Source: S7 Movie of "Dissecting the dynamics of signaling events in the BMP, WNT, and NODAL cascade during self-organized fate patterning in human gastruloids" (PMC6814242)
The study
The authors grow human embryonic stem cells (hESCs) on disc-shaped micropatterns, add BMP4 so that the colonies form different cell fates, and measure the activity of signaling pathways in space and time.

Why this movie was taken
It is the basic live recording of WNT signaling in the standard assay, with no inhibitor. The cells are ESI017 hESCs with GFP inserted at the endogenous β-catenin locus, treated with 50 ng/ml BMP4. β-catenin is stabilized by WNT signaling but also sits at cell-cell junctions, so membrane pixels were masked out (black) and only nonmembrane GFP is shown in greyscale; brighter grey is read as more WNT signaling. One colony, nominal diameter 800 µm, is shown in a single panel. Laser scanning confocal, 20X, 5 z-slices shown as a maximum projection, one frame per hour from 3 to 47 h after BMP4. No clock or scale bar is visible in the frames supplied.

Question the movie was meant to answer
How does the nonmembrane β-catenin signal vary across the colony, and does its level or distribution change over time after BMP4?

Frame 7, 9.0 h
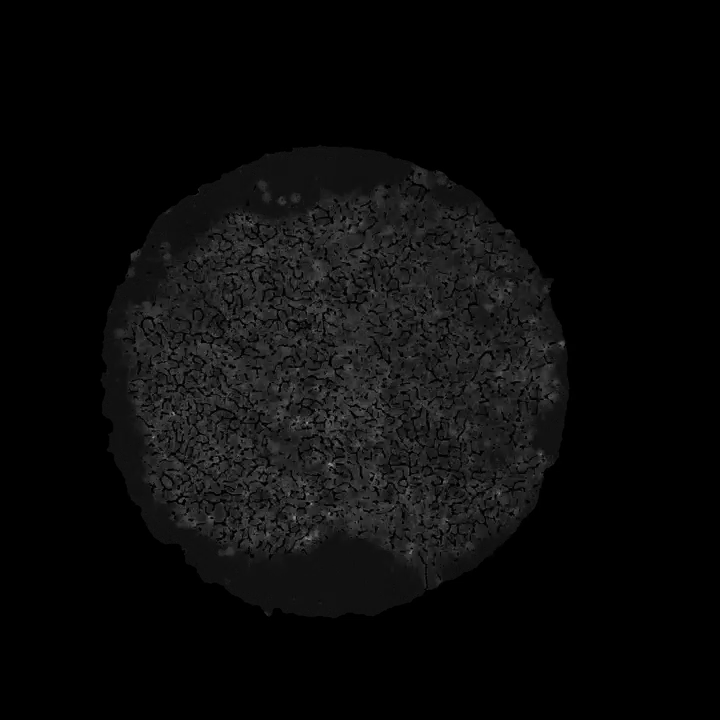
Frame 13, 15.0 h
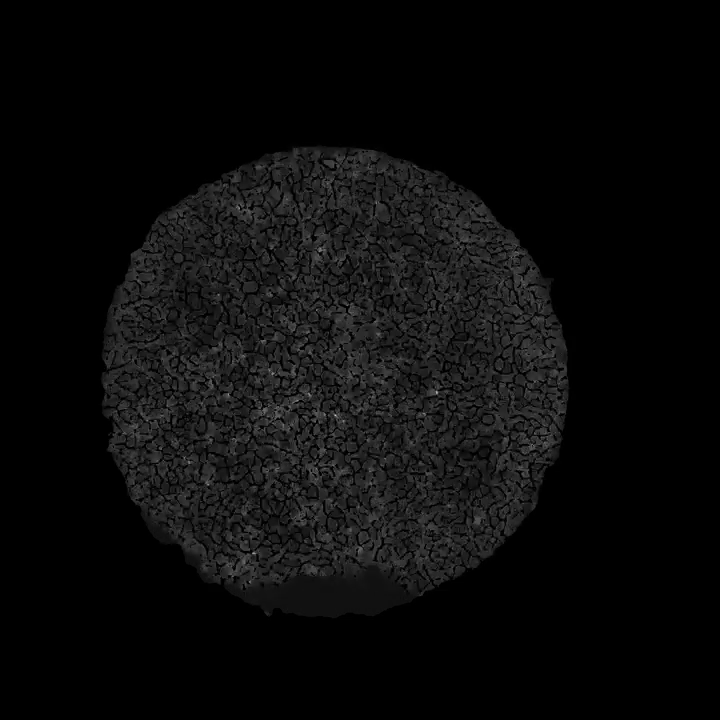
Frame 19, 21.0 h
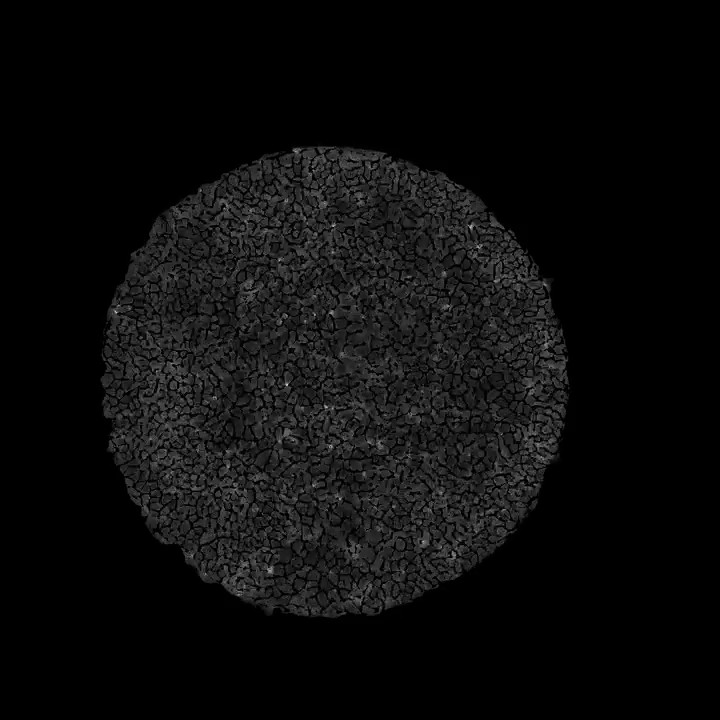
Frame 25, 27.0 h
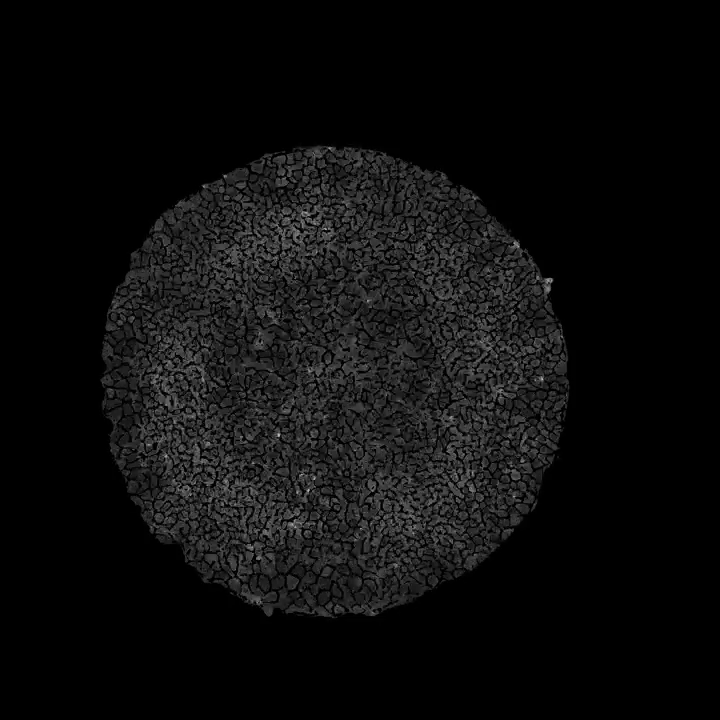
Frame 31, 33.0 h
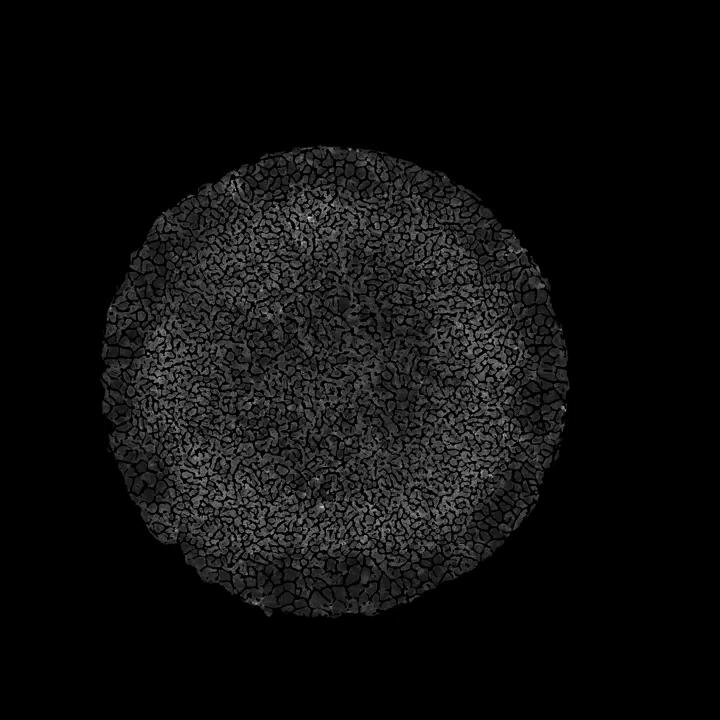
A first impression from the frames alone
The late domain border resembles the earlier retraction front. Frames: at 8-11 h the sheet stops roughly 100-150 µm short of the edge along a broad, fairly straight bay. The bay refills by 17 h. From about 33 h the annulus ends along a nearly straight chord of similar span and depth, and the refilled bay becomes broad-celled rim. The upper gap seems to show a weaker version of this. Inference: newly spread, low-density tissue may be biased to the flat, low-β-catenin state, perhaps through greater BMP receptor access, YAP or matrix contact. The right flank retracted much less and still forms a rim, so retraction history could at most modulate border position.

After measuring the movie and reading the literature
Late ring border matches one of two gaps
In one human gastruloid colony the late edge of the high β-catenin ring lies near one of two early gaps in the cell sheet but not near the other, and in the one other untreated colony with large gaps no link was detected, by a test too weak to rule out a small one.

The proposal needs deep early gaps to become deep late borders. Of five deep bays in two colonies, one did so. Engineered gaps, fate staining and more gapped colonies, which could settle it, are not available, and cell tracking failed.

What is seen is clear. In S7 the sheet pulls back until about 17.5% of its footprint is bare at 9 h, and refills by 18 h. The bottom bay reaches about 130 µm; the top one is about 70 µm. From about 29 h a bright β-catenin ring ends outside in a dark rim. At the bottom its border is 103-110 µm deep against a mean of 82-92 µm, the deepest sector, close to the old front. That part of the observation is right, although the old front is curved and the late border is a flatter chord.

The rest does not hold. The top border is no deeper than average. Lobes of about 100 µm appear at 147° and 330°, where the gap was about 6 µm. Around the colony r is 0.25 (p 0.11), while the same test picks up an inserted 15 µm effect (r 0.69). Leaving out the bottom makes the relation negative.

S12, the untreated control with large gaps, has three bays whose borders differ from the mean by -43, -4 and +7 µm. Its late intensity is similar in refilled and never-bare tissue. Its border is too ragged to exclude a 25 µm shift. S15 and S14 barely retracted. S11 received LDN, which alters the rim; it shows a weak positive late relation (r 0.22). Refilled tissue in S12 is dimmer for its depth at 24-26 h and not by 36 h, but a second test did not see this.

The source already describes contraction on Rock-inhibitor withdrawal, respreading, and a stationary outer edge, visible in nine-colony radial means. Its stained colonies show scalloped borders, imaged or not, and pSMAD1 highest at the edge. None of these compares gap and border by angle. Related work shows crowding history can bias hESC fate.

Inference: a scalloped border that happens to fall on an old bay in one sector is enough to explain S7. Why borders scallop, and whether thin tissue, receptors, YAP or matrix contribute, is untested. The conclusion covers S7, and S12 with low power, not gastruloids in general.

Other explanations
A. Refilled thin tissue is locally biased to the rim state, about 10%. For: bottom bay is among the dimmer sectors at 18-27 h (36-33 units at 20-75 µm depth; others 36-44 at 18 h) and hardly rises at 75-110 µm (34 to 38 over 18-33 h; left 40 to 56). Against: S7 top bay, lobes without gaps, 3 S12 bays.
B. Local substrate or pattern defect causing both weak attachment and a deep border at the bottom, about 10%. Untested; one colony.
C. Mask or display artefact, under 5%. The mask is fixed and bare substrate is uniform grey (about 17 units, s.d. 2.5).
D. Separate and compatible: a brief imprint that fades, about 30% that it is real. For: S12 depth-matched r -0.24 at 24-26 h (p 0.05, 0.02), -0.04 at 36 h; S11 negative at 22-24 h (p 0.02). Against: the second angular test in S12 finds none at 20-30 h (r -0.12 to +0.20 for intensity); S11's angular intensity r is still -0.21 to -0.31 at 36-44 h, so it may not fade there; p values are uncorrected.

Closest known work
Nearest opened: PMC6814242 (source): same contraction, respreading and rim; by radial average only. Left as new: only the angle-by-angle comparison, which came out mostly negative.
PMC11178500 (opened, passages): crowding history in growing hESC colonies sets ETV4 and pre-patterns neuroectoderm/mesendoderm. Same: density biases fate. Differs: no gaps and no extraembryonic rim border.
PMC9106331 (opened, passages): BMP range from the edge in different colony sizes, crediting Etoc 2016; suggests cells kept loosely packed by ROCK inhibitor behave like a colony edge. Differs: no retraction history.
PMC7728446 (opened, passages): same assay; reseeding density changes composition. No border analysis found.
PMC9867713 (abstract only): epithelial disruption exposes hiPSCs to TGF-β. PMC5769627 (abstract only): radial pSMAD1 gradient.

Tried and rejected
First gap trace had debris spikes near 256° and the first border trace gave r up to 0.46 at 36 h (late mean r 0.35, shift p 0.04); the fixed-threshold border with median-filtered gap gives r 0.23-0.25, p 0.10-0.11, so the result is method-sensitive. Template tracking failed (6 of 144 points consistent at 17-33 h, 1 of 144 at 23-47 h; 23 of 108 at 9-17 h, median 37 µm outward). S12's scattered border (s.d. 34 µm) makes its angular test weak. The S12 bay listing printed one bay twice (225-24° and its part 225-357°); counted once. Membrane fraction as density proxy is coarse and jumped in all sectors at 33 h; 'broad-celled' was judged by eye. S9, S10, S13 not opened (limit of five).

